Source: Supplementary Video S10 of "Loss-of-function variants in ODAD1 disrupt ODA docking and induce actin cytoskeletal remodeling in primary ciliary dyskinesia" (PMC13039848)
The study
The authors take nasal epithelial cells from healthy donors and from patients carrying variants in ODAD1, a gene for a component of the outer dynein arm docking complex of motile cilia. They grow the cells as air-liquid interface (ALI) cultures and examine the cilia and the epithelium.

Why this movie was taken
It is the healthy control for a set of ALI recordings; companion movies show patient cultures. The culture was differentiated to Day 24 and filmed in M199 medium right after mucus removal. Single panel, greyscale, label-free differential interference contrast (DIC) high-speed video; there is no fluorescent marker. The methods give a 60x oil objective, 37 °C, 5% CO2 and 255 frames per second. No clock is printed; the file has 2000 frames but only about 500 distinct ones, so images repeat and real time per file frame is uncertain. Scale bar 20 µm.

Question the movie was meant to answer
Do the cilia of this control culture move, and if so, with what pattern, frequency and coordination?

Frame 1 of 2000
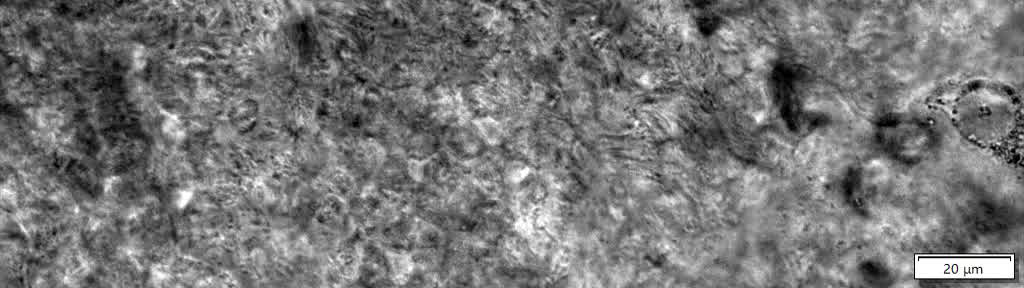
This is a healthy donor's nasal epithelium, seen from its apical surface after 24 days of differentiation at air-liquid interface. In such cultures, multiciliated cells, each bearing a couple of hundred motile cilia, normally sit among mucus-secreting cells, with basal cells beneath. Inside each cilium, dynein arms use ATP to slide neighbouring microtubule doublets, and the axoneme's linkages turn that sliding into bending. The outer arms supply much of the power and set beat frequency; ODAD1 belongs to the complex that docks them on the doublets. With docking intact, cilia should beat fast, with a forward power stroke and a bent recovery stroke, and neighbours coupled through the fluid should move mucus. This control tests for that baseline.

The culture already looks well ciliated: fine, closely packed streaks, which I read as cilia caught at different bends, carpet most of the surface, and local groups share a slant, hinting at patchwise alignment. Toward the scale-bar end the surface is smoother, probably with fewer cilia or out of focus, and a rounded body rimmed with granules sits there, perhaps a shed or dying cell. With the overlying mucus just removed, the cilia should meet little load, but one still frame cannot show whether they beat.

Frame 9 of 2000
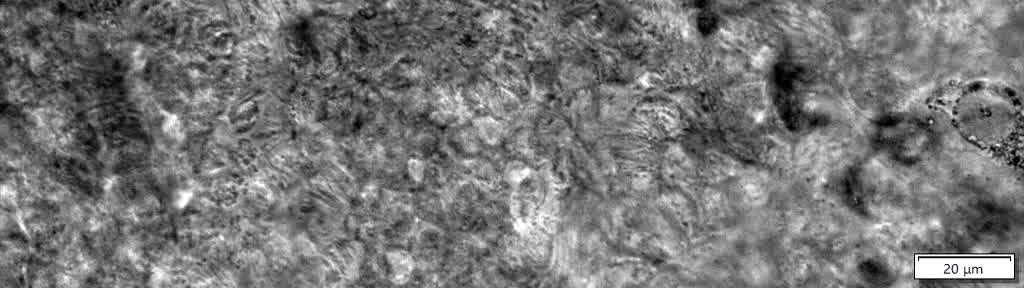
The cilia are beating: within a few file frames the fine streaks change slant and curvature across most of the carpet, while the granule-rimmed body and the dark cell-sized patches stay put to within about a quarter of a micrometre. Those landmarks rule out drift of the whole culture, so the motion belongs to the cilia, presumably dynein-driven bending. Beside the densest streaks right of centre, one group changes from slanted lines to a fan of parallel arcs, so cilia of one cell or a few neighbours seem to bend together. Other patches point differently at the same moment, which shows that alignment is partly local; it does not tell whether those patches beat in step, since cilia with different directions can share a phase.

Small pale polygons between the tufts keep their places, though one loses part of its outline, probably as cilia sweep over it. They may be non-ciliated apices or gaps in the carpet. At 255 frames per second this span would be at most about 30 ms, less with repeated images. Healthy airway cilia usually take around 100 ms per beat, so this is probably only part of a cycle, too little to give frequency or stroke direction.

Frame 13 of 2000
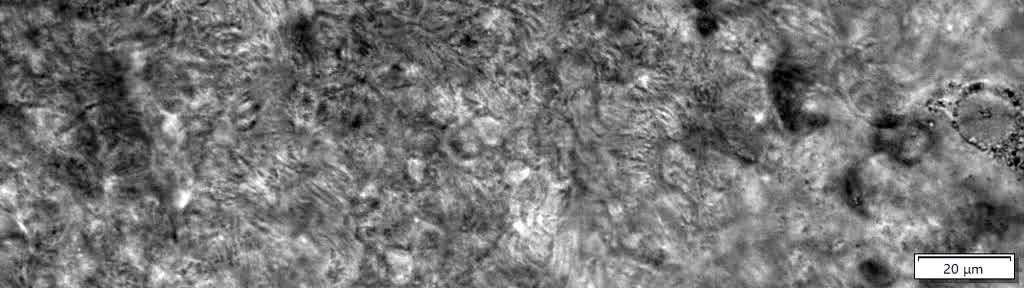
The cilia keep bending, and the tufts are at different points of their stroke. The group that had formed a fan of parallel arcs has lost it and now shows shorter, more oblique streaks. Its cilia have therefore moved on together to another shape, although I cannot tell power stroke from recovery. Keeping a shared shape while changing it fits cilia whose basal bodies point the same way within a cell and whose beats are coupled through the thin fluid layer; the movie shows only the shared motion.

Among the pale polygons, a dark crescent has sharpened into a partial ring around a small bright spot, while the polygons themselves hold position. Probably cilia are swinging around or across that spot, since a new structure could not form in at most about 16 ms. The polygons' persistence favours stationary non-ciliated apices or gaps over ciliary tips. No tuft has yet clearly returned to an earlier shape, so a full cycle and its frequency remain unmeasured.

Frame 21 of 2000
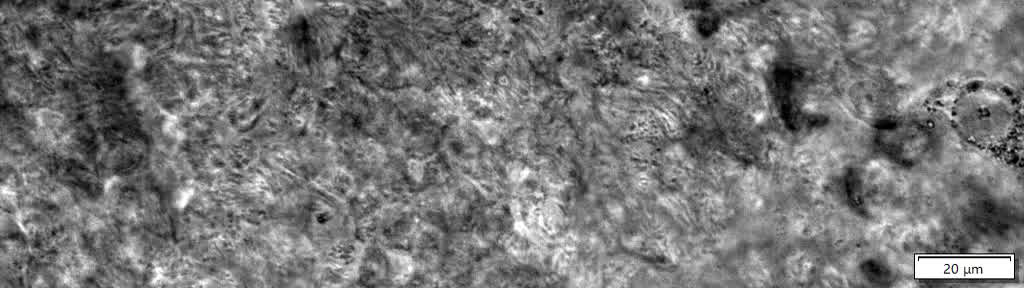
The cilia in the right-of-centre tuft are now at different angles to the surface, as the bending that dynein drives carries them through the cycle. Their short oblique streaks steepen, then give way to longer curved arcs with a cluster of dark dots alongside. The dots are probably cilia seen nearly end-on and the arcs cilia lying flatter, so this one tuft would hold several stroke phases at once. That fits neighbours beating with a small lag, the local basis of metachronal waves, but no travelling wave can be followed here. Small surface granules exposed by passing cilia could also give dots.

The arcs recall the earlier fan, but the dots make this no clear return, so frequency stays unmeasured.

The partial ring among the pale polygons has faded to a dark spot, which supports passing cilia over a fixed structure. One polygon narrows in place while its neighbour keeps its outline, probably because cilia cover part of it.

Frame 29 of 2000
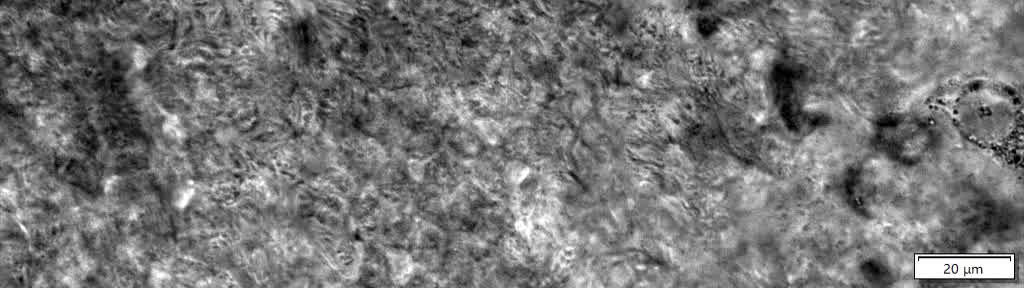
Cilia over much of the carpet have now come full circle: their streak pattern, which lost all resemblance to frame 1 between frames 9 and 21, resembles it again at frame 29. Repeated dynein-driven bending therefore takes roughly 28 file frames per beat in the commonest patches. That is about 9 beats per second if one file frame is 1/255 s, within the 5–17 Hz reported for healthy nasal cultures at 37 °C (PMC12193728), although repeated images leave the clock uncertain.

The right-of-centre tuft is slower. Its long arcs break up and its cilia settle into short oblique streaks with a shared slant, yet its pattern has not returned to frame 1. Its two passages from arcs to oblique streaks thus fall within one cycle, perhaps one in each stroke. The dark dots go with the arcs, which favours cilia seen end-on.

Among the pale polygons, the narrowed one regains its width, and the dark spot breaks up to leave the faint round outline present at frame 1. Both fit cilia sweeping across fixed apices once per beat. The granule-rimmed body has meanwhile swung by about half a micrometre and back, so beating cilia probably shake it.

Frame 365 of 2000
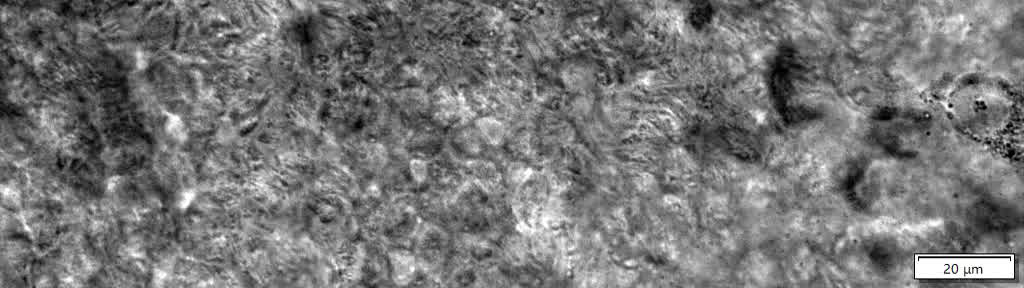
The ciliated carpet keeps beating in the same places, so its motion is sustained rather than a brief twitch after mucus removal. Streaks still change slant, the tuft right of centre still holds its cilia in aligned groups, and neighbouring patches keep somewhat different orientations. Over this stretch the beat averages about 30 file frames, 8–9 Hz if one file frame is 1/255 s. Sustained beating fits working dynein arms with ATP available, but does not show stroke shape.

The new event is at the sparsely ciliated end, where the tissue moves in two ways. The granule-rimmed body rocks back and forth by about 1 µm in the rhythm of the beat, so cilia probably push it, directly or through the fluid. It also slides about 1.4 µm across the field, while the central pale polygons move only about 0.6 µm in another direction, toward that end. A stage shift would carry both alike, so the epithelium is deforming or a loosely attached part is slipping. The dark ring beside the body has opened into a broken curve, the nearby crescent has gained a pale inner border, and a dark granule now sits free. These changes probably come from that movement, although a small height change could contribute.

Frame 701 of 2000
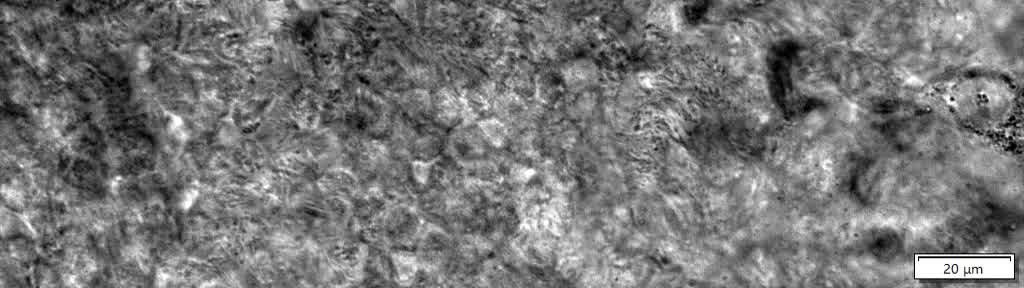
The control epithelium keeps its ciliated state: streaks cover the same parts of the carpet and still change slant, and the tuft right of centre still bends as an aligned group. The size and rate of the flicker that beating produces are unchanged, so the cilia have neither stalled nor slowed, which fits continued dynein activity and ATP supply. The tuft's present wavy streaks are just one phase of its beat.

The sparsely ciliated end keeps sliding. The granule-rimmed body moves another 1.4 µm or so while still rocking by about 1 µm with each beat, and the central carpet moves about 0.5 µm in its own direction. The dark crescent has thinned and softened, the broken curve beside the body has faded, the pale ridge has shortened, and a rounded dark body near it is clearer. Attached cells or mucus remnants that shift and tilt as this end slides could do this, perhaps with a slight change of height. Fine arcs within the crescent shift from moment to moment, probably cilia beating out of focus, so this end may be less bare than I suggested.

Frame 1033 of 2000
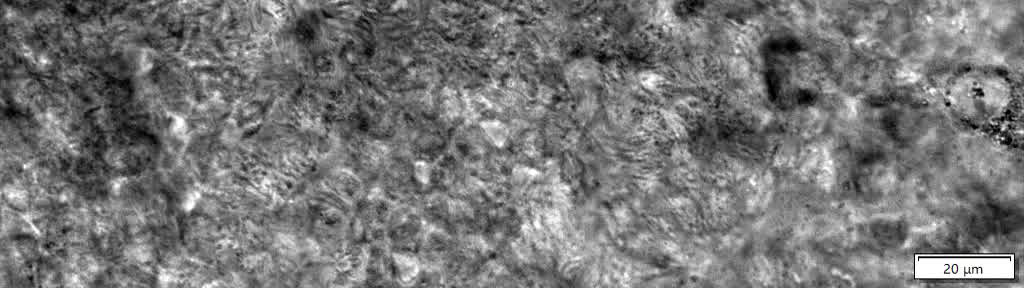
The control epithelium keeps the same ciliated layout and its cilia keep beating: streaks in the carpet still change slant from moment to moment, and the tuft right of centre still bends as an aligned group. Beat rate and the amount of flicker are as before, so the movie shows no loss of activity, consistent with dynein still being supplied with ATP.

At the sparsely ciliated end, the granule-rimmed body slides about 1.1 µm further and still rocks with each beat. The dark crescent has split into separate pieces around a pale, flickering patch, and the rounded dark body has become a paler wedge. These shapes outlast individual strokes, unlike the flicker, which is probably cilia beating there. At 255 frames per second the interval is at most about 1.3 s, too short for differentiation or ciliary growth. Cells or mucus remnants attached to the sliding region were therefore probably shifted and tilted. The body stays sharp as it moves, which argues against a uniform focus change, although structures at other heights would respond differently.

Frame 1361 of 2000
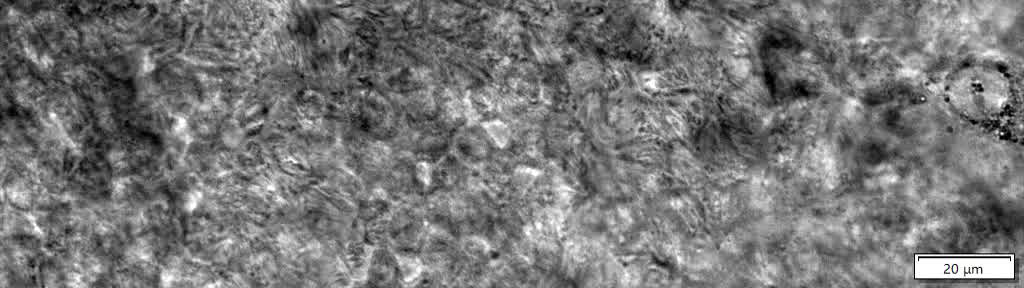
The control epithelium holds its beating state: cilia fill the same areas, keep changing slant and keep the same local slants, and neither beat rate nor the amount of flicker has changed. A pale patch below the centre of the carpet dims and brightens as the streaks over it change, probably because cilia there turn their sides and tips to the light in turn, so I count it as beating rather than a change in the tissue.

At the sparsely ciliated end, the paler wedge is a rounded dark body again, and the angular dark patch below it has become rounder and lost its sharp pale border. The reversal suggests attached cells or mucus that tilt, rise and settle above the ciliated surface, rather than material carried away. The granule-rimmed body stays sharp but is not firmly held: it slides another 1.2 µm or so in this interval and swings by about 1 µm in the beat rhythm. Beating cilia therefore seem to shake tissue that is only loosely anchored, and the slow slide goes on at much the same pace.

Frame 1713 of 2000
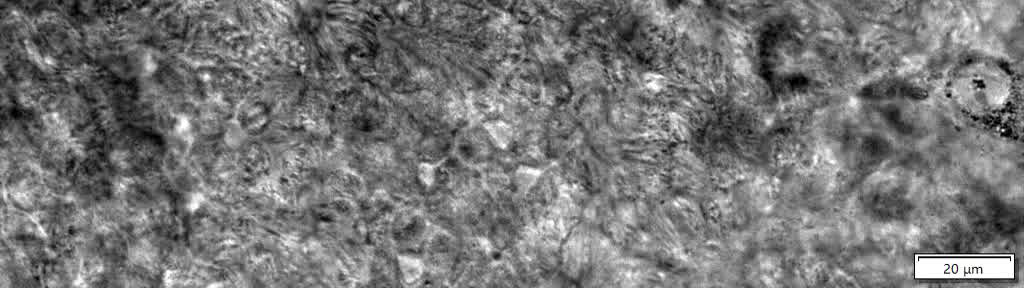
The control epithelium keeps beating without visible change: its cilia fill the same areas, still shift slant from moment to moment, and hold the same local slants and beat rate, with no sign of stalling. The pale polygons between tufts keep their arrangement as the carpet creeps about 0.3 µm, so its organisation is stable while its cilia move.

At the sparsely ciliated end, a cell-sized rounded dark patch with a pale cap now stands out below the rounded dark body. It is not a new arrival: a dark oval has been moving in from the scale-bar side since the first frame, had become faint by frame 1361, and has now darkened again and gained its cap. It persists while cilia around it flicker, so it is not a stroke phase, and is probably an attached cell or mucus remnant carried along with the sliding region and tilted or raised. The granule-rimmed body slides a further 1.3 µm and keeps rocking. The granule at the tip of the dark tapered structure beside it has turned from a bright point into a dark-edged ring, as a small change in height or focus would produce. Both sideways movement and local height changes are therefore likely here.

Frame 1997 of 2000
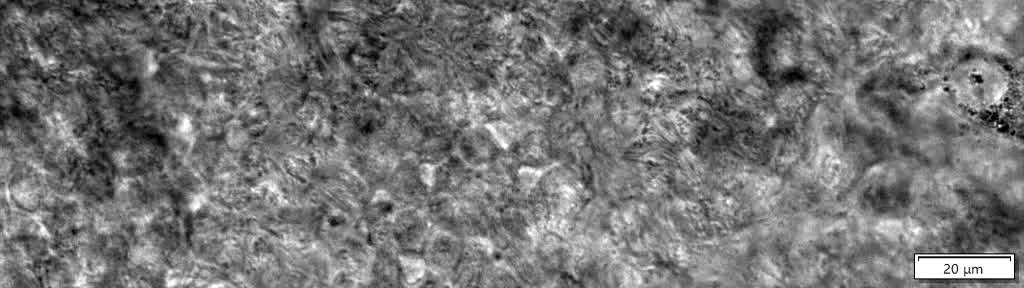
The control epithelium is still beating at the end of the recording, at the rate and with the amount of flicker it had at the start. The tuft right of centre still bends as an aligned group. The larger pale polygon near the centre narrows and widens repeatedly in the last stretch and is narrow at the final frame, while the round outline beside it gains a dark spot about every 28 file frames. This rhythm fits cilia sweeping once per beat across non-ciliated apices or gaps.

At the sparsely ciliated end, the capped round patch persists with a clearer rim, so it is probably an attached cell. The granule-rimmed body still rocks but slides only about 0.5 µm more, roughly 7 µm in all, against about 2.6 µm in another direction for the central polygons. Beside it, the tapered dark structure has become a blunt arch, and the granule's ring is now a compact dark dot, which suggests small changes in height or focus as well.

The movie therefore shows sustained, rhythmic beating, consistent with functional dynein arms. It does not show outer-arm docking directly. The rhythm is near 30 file frames per beat, 8–9 Hz if one file frame is 1/255 s; only that clock is uncertain.

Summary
In this healthy nasal culture, dynein-driven doublet sliding presumably bends the cilia, and fluid coupling and aligned basal bodies probably keep near neighbours in step; the movie shows only the resulting motion. The cilia change slant and curvature by frame 9, and many patches return to their starting pattern by frame 29. The tuft right of centre is slower, near 36 file frames per beat. Beating continues to frame 1997 with no change in rate or amount of flicker. The file spans at most about 8 s at 255 frames per second, too short for differentiation or ciliary growth.

The tissue also moves. The granule-rimmed body slides about 7 µm from frame 1 to 1997 and, throughout, rocks by about 1 µm in the beat rhythm. The central polygons move about 2.6 µm in another direction, so stage drift alone cannot explain this. Sliding and rocking probably cause many shape changes at that end, perhaps with height or focus changes.

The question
The cilia clearly move. Rhythmic motion covers about three quarters of the field; the same measurement finds almost none in the companion patient cultures ALI-PCD-1, -3, -4 and -7. That contrast fits the mostly immotile cilia reported when ODAD1 is absent (PMC8835943), but one field per culture cannot prove the cause. The pattern is repeated bending; power and recovery strokes cannot be separated from above.

The middle beat period is about 30 file frames, or 8.4 Hz if one file frame is 1/255 s, with most of the field between 6 and 10.5 Hz. Healthy nasal cultures at 37 °C beat at 5–17 Hz (PMC12193728). Counting only the roughly 500 distinct images at 255 per second would give about 34 Hz, which is implausible, so 8–9 Hz is the likelier reading.

Coordination is local: neighbouring patches, mostly about 5–12 µm across, beat at different frequencies and so cannot stay in phase. I could follow no metachronal wave, but the fine streaks would make one hard to see.

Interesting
1. Each patch keeps its own frequency: the map from the first half of the movie predicts the second half well. The patch size suggests single cells or small groups, with coupling too weak to lock neighbours. I am confident of the mosaic, less so of its link to cell borders. Membrane labelling, and added viscosity to alter coupling, would test it.

2. The granule-rimmed end slides at just under 1 µm per second on that clock and rocks with the beat. Ciliary forces may shake a loosely attached sheet; the slide could be the same push, or relaxation after mucus removal. I am confident of both movements, not their cause; crawling is unlikely at this speed. Arresting the cilia should stop the rocking and show whether the slide depends on them.

3. Streak slants vary from patch to patch but share a common bias across the field. Planar polarity may be set mainly within small groups, as in disorganised bronchial cultures where patches of 10–20 µm share a beat direction (PMC7242329). DIC favours some line directions, so the bias is uncertain. Basal-foot staining and bead tracking in the same field would test it.

